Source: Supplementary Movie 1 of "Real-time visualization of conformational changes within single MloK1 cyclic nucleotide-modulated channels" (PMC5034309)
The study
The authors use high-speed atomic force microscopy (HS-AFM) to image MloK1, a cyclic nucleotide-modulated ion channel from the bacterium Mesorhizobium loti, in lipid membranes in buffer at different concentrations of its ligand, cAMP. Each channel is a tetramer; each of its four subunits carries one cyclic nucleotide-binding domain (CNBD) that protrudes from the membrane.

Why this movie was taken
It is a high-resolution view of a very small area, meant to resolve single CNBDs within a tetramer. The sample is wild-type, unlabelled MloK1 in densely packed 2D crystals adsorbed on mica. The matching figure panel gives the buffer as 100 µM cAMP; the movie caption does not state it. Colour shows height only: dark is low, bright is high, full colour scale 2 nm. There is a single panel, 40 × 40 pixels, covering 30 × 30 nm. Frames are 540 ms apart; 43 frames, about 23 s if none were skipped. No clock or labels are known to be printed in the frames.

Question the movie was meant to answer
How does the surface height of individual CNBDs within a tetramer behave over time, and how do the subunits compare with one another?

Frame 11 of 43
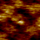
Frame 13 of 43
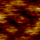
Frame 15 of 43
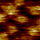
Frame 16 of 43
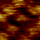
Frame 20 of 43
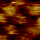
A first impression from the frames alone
All very tall excursions of the central channel recur at one sub-site and switch on within a single frame. Seen: the tall knob, crest or mass appears in frames 11-12 (12 from my notes), 24-25, 31, 33 and 38. It is always on the same side, about 5-8 nm long and several scan lines thick. Each rise takes one 0.54 s frame from a low or intermediate surface, and most falls do too. The opposite side reaches only intermediate height (frames 9, 15). Inference: one or two subunits switch in a nearly all-or-none way while their partners do not, so subunits of one tetramer are not equivalent over this window. A working site should refill with cAMP in milliseconds at 100 µM. Repeated excursions over about 15 s therefore suggest a site that stays empty, cannot bind, or is damaged or mechanically loose, rather than ordinary unbinding. The abrupt lower border in some frames leaves tip dragging open.

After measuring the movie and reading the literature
Same channel edge pops up repeatedly, already published
In a 23-second movie of one bacterial ion channel, the same patch rises about 1 nm in five of five brief episodes while the upper right part stays low; the source paper already shows these frames and explains them as individual ligand-free subunits blinking.

First, what cannot be tested: this movie has no retrace, no force series and no sign of ligand, and the other movies are too coarse to locate a sub-site. Everything below concerns one channel and five episodes.

MloK1 is a four-subunit channel, and each subunit holds a cAMP-binding domain above the membrane. The first reader noticed that all very tall excursions of the central channel recur at one place. The pixels agree. Patches above 1.45 nm appear in frames 11, 12, 24, 25, 31, 33 and 38, making five episodes, and all five fall at the same place (5 of 5). The lower right edge goes from 0.54 to 1.41 nm, while the upper right does not rise. No place outside the channel rises by more than 0.69 nm, against 1.12 nm here. Edges with a similar slope in neighbouring channels reach at most 0.60 nm, and drift and saturation are negligible.

Several results narrow the claim. The place is robust but the "side" is not: the resting bump is small, and taking the lattice centre instead turns the direction from down to left and can shrink the offset to about 1 nm. The right part of the channel also rises in frames 31 and 33, so the partners are not wholly still. Two height classes fit better than one, but intermediate values exist. The one-frame rise is the sampling limit, and two of five episodes last two frames. A neighbour at the right border also becomes tall in frames 40-43.

The best explanation is that one or a few adjacent binding domains have lost their ligand and flicker. Height and place are seen; the empty site, the lid and the number of domains are inferred. Scan overshoot is unlikely. A loose or damaged domain remains possible.

None of this is new. Figure 2d of the source paper shows the same molecule and event frames, with arrowheads on the lower and lower-left subunits, and on the upper right in one panel. The text says the same subunit may blink for extended periods at saturating cAMP, that repeated binding is therefore improbable, and that a closed lid could keep a site empty; tip energy and crosstalk are discussed. Figure 4 and the supplement support slow refilling and blinking without ligand. The reader's inference is essentially the authors' own, apart from damage or a site that cannot bind, which is untested.

Fluctuating subunits are also reported in CorA, and a contrasting concerted transition in SthK. What is left is a position statistic on one molecule.

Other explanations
1. Tip-driven or damaged, mechanically loose domain (19%). For: the paper says scanning promotes ligand loss in low cAMP; the central channel is lower and smaller than most neighbours and fades to 0.78 nm in frames 39-43. Against: neighbours under the same tip show no comparable rise; the paper's 100 uM control is stable over 90 min. It needs a force series or retrace, which do not exist here.
2. Feedback overshoot or parachuting at an edge (4%). For: the ridge is elongated close to the fast-scan axis and lies on a downward slope. Against: 4-5 rows in the strong frames, and 0 of 43 frames show a rise above 0.7 nm at 94 comparable edge pixels. Single-row streaks at frames 19 and 31 (left) show what scan artefacts look like. Frames 11, 25 and 38 are only 1-2 rows thick above threshold and are individually less secure.
3. Contaminant or lipid trapped at one spot (5%). For: only place and height are seen. Against: ~1 nm amplitude matches the paper's blinking.
4. Repeated unbinding and rebinding of cAMP (2%). Against: 100 uM ligand, ~0.2/s off rate quoted by the paper, blinking rate independent of cAMP.

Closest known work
Nearest: PMC5034309 (opened; source). Same molecule, frames and argument; what is left as new is only the position statistic on one molecule.
PMC6927688 (passages opened): CorA pentamers by HS-AFM, with individual subunits fluctuating and asymmetry on Mg2+ loss; different channel and ligand.
PMC6162275 (passages opened): SthK by HS-AFM, concerted transition of all four subunits, with the authors' caveat on crystal contacts; a contrast.
Mari 2011 and Kowal 2014: known only as citations in opened papers, not found by search, not opened.

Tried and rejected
Drift as the cause of the fixed place: residual shifts too small. Saturation: 7 pixels. Edge overshoot: 0 of 43 frames at 94 control pixels. Frame-wide height gain: the surroundings are not higher in event frames (0.668 v 0.709 nm). Temporal clustering: two adjacent pairs, p=0.25, so no dwell-time claim. Sub-site repeat in Movies 2 and 3: too coarse, failed or mixed. Cooperativity from the SE-W correlation of 0.77: rejected, the boxes lie within one blurred ridge. A right-edge neighbour is tall in frames 40-43 (up to 1.46 nm), so the central channel is not the only one that rises; it is cut by the frame and its sub-site cannot be judged.

